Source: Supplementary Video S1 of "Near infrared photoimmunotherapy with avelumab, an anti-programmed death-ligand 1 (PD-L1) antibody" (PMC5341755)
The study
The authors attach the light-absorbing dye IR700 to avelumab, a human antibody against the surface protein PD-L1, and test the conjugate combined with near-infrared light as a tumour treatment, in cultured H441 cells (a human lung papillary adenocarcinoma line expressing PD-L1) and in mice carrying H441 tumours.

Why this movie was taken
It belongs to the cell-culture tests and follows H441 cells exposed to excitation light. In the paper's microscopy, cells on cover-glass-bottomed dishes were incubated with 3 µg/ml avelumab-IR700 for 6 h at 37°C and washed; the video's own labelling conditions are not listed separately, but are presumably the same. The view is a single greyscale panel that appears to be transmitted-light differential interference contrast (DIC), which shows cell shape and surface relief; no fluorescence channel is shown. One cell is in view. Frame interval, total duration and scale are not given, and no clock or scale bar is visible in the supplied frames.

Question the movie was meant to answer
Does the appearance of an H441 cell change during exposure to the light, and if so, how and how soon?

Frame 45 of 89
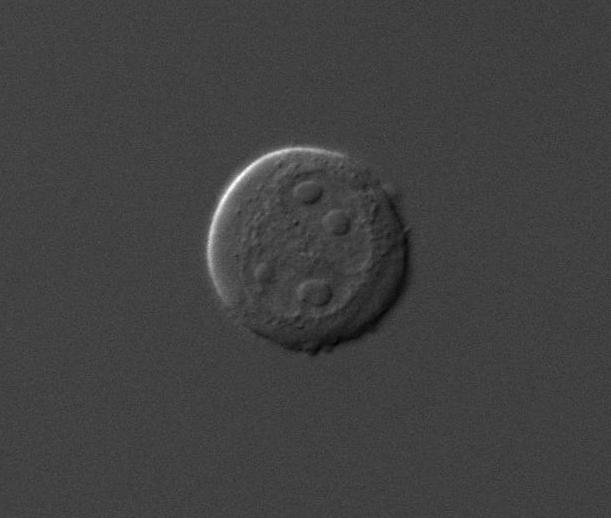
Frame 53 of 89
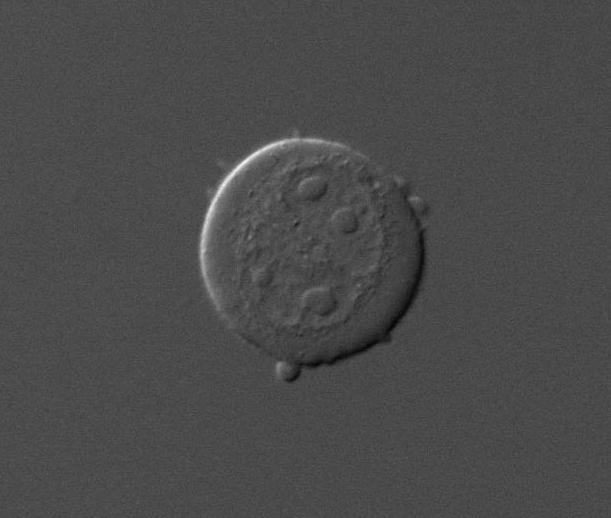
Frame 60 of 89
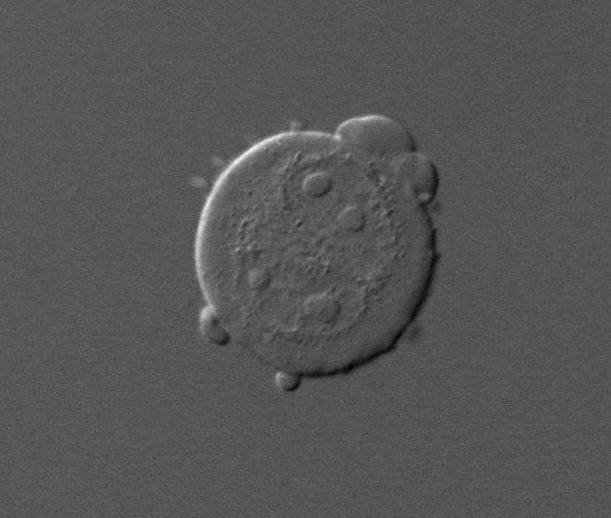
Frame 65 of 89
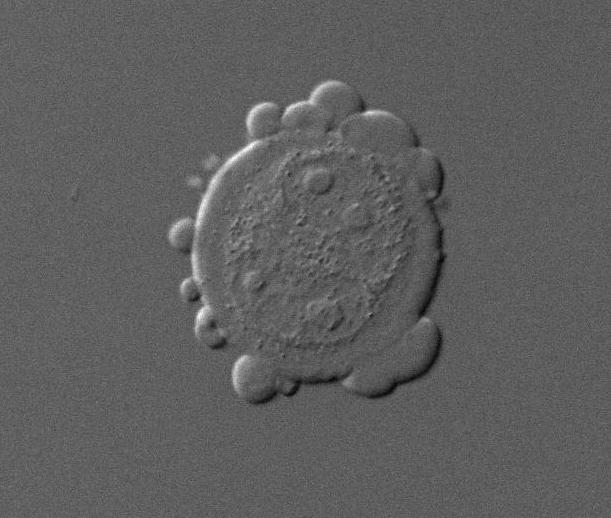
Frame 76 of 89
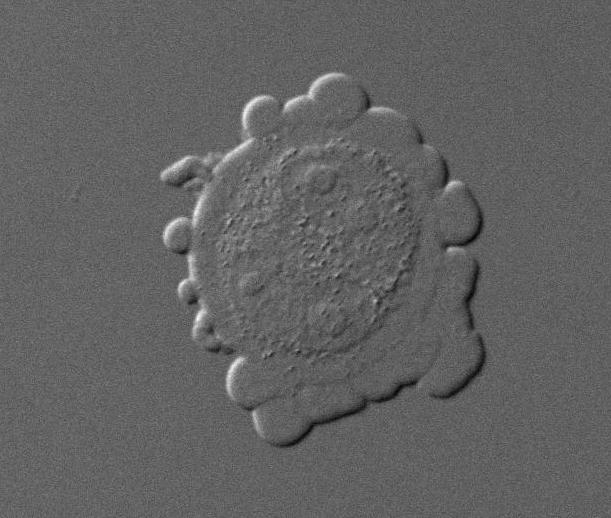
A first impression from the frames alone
Distant sites bleb almost together after a quiet interval. Seen: one flank blebs at 60 to 61, little happens at 63 to 64, and about five blebs appear on separated stretches by frame 65. The body hardly widens in that step, which argues against a hidden long pause. Known: blebbing is usually local, and pressure relief at one site may lower the drive elsewhere. Inference: the synchrony suggests a cell-wide trigger, such as a calcium wave, ATP collapse, calpain cleavage of membrane-cortex linkers, or a shared pressure threshold.

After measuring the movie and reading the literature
Five surface bubbles appear within one movie frame
In one filmed cancer cell being killed by light, four or five new surface bubbles appeared between one frame and the next, but one cell without a clock cannot show whether they were triggered together or arose independently as the cell swelled.

What cannot be tested comes first: the paper has one movie of one cell, without timestamps, stated interval, control movie or reporter. Synchrony between cells, and any cause, are untested.

What is seen. During light-triggered killing this H441 cell swells, then blebs at one site after another from about frame 51. A large lower-right bleb arises at 60-61, a top bud at 61-62, and no new lobe is seen at 63 or 64. By 65 four or five have appeared over the top, left and lower left. Their sites hold no area outside the slightly widened frame-64 outline in frames 61-64, and keep their blebs afterwards. This happened once, in 1 of 88 steps.

Whether it is synchrony is undecided. Over 29 eye-counted onsets (frames 51-83) the scatter is close to random (dispersion 1.19, P = 0.17). A step as large as five has P = 0.03-0.06, depending on the window; if the top lobe is counted as growth of an older bleb, a step of four has P = 0.17-0.30. Two results go against my reading: a lull followed by five has P = 0.006-0.011, though picked after looking, and four of the five blebs are at a similar stage at 65 (82-88% of their next-frame area). The counting was not blinded.

The first reader excluded a hidden pause because the body hardly widened. It widened by 1.4 px, against 2.35 px in the steps on either side. That speaks against a long pause, but volume entering blebs need not widen the body. The internal texture changes more across 64-65 than in any other step (0.654), as much as in two to three ordinary frames. Refocusing, as at 11-12, distortion beside the new lower-left bleb, a short delay or real internal movement could each contribute.

A signal reaching the whole cell should involve the bare right edge too; it blebs at 67 and 72. This is weak evidence, since five random sites would fall in so narrow an arc about one time in five.

The paper reports swelling, blebs and rupture, without timing. The nearest work, PMC5732807, describes swelling, a few blebs and irregular blebbing, and PMC5354669 already proposes blebbing at a critical volume. Independent local detachments caught by coarse sampling are my choice (about 62%); a shared mechanical threshold is the main rival (20%), a longer step next (10%). Interest is low.

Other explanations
1. Shared swelling or pressure threshold crossed by several weak sites together: about 20%. For: radius rises +1.75 and +2.35 px in the two quiet steps just before; the similar bleb stage; critical-volume blebbing in NIR-PIT is published. Against: blebs start at 51-57 at smaller size and go on arriving after 65; the right edge lags; pressure was not measured. 
2. A longer interval at 64-65: about 10%. For: the lowest texture correlation of the movie, equal to 2-3 ordinary frames; 64-66 together widen 3.75 px against about 2 expected. If the step were 2-3 times longer, P(5 or more at 65) would be 0.03-0.13. Against: the 64-65 radius step alone is ordinary, and refocusing also lowers texture correlation. Body plus bleb volume, taking shapes as spheres (rough), is about 387 thousand px3 against 306 and 425 thousand in the two steps before. 
3. Cell-wide biochemical signal (calcium wave, ATP collapse, calpain): about 5%. Entirely untested by a DIC-only movie; the lagging right edge is weakly against. 
4. Refocus revealing blebs already present: about 3%. Against: 0 px outside the widened outline at all five sites in 61-64, a sharp rim beside them at 64, and persistence to 71.

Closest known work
Nearest: PMC5732807 (opened), 3D phase microscopy of NIR-PIT. 3T3/Her cells swelled and 'simultaneously formed a few blebs' that grew and merged before rupture (simultaneous with swelling, as I read it); MDA-MB468 swelled 33% before blebs formed, and bleb formation was 'irregularly observed'. Same treatment class and sequence; other cells and antibodies; no timing between sites in the passages read. 
PMC5354669 (passages opened): swelling within 30 s, distinct blebs within 3 min; 'when the cell volume increases to a critical point, the cell membrane forms blebs and ruptures'. Same threshold idea; no bleb-to-bleb timing. 
PMC7750460 (passages opened): hypotonic swelling of CHO cells, small and large blebs within the first minute; blebs in different regions, neighbours merging. No light damage; no onset statistics in the passages read. 
PMC5709380 (passages opened): threshold pressure for a bleb given a weakened cortex patch; model plus experiment. 
PMC7817837 (not opened, abstract only): calcium rise restricted to expanding blebs. 
Left as new: only the within-one-frame coincidence of 4-5 blebs in one H441 cell, not shown to exceed chance.

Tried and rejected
Automatic masks fail from about frame 73 (dropped lobes, filled gaps) and sometimes fill body-bleb notches earlier, so onset counts rest on the eye. Inscribed-circle radius jumped with mask gaps and was replaced by edge rays on bleb-free flanks, valid only to 71, with about 1 px scatter (it falls at 61 and 67). Texture correlation as a clock was rejected as proof of a gap, because the visible refocus at 12 lowers it too, and so does local distortion by a bleb. Bleb appearance 'full-sized at once' was first judged by eye; the measurement narrowed it to 82-88% for four blebs and 64% for the top one. The first segmentation run returned nothing. No timestamps: only PNG frames.

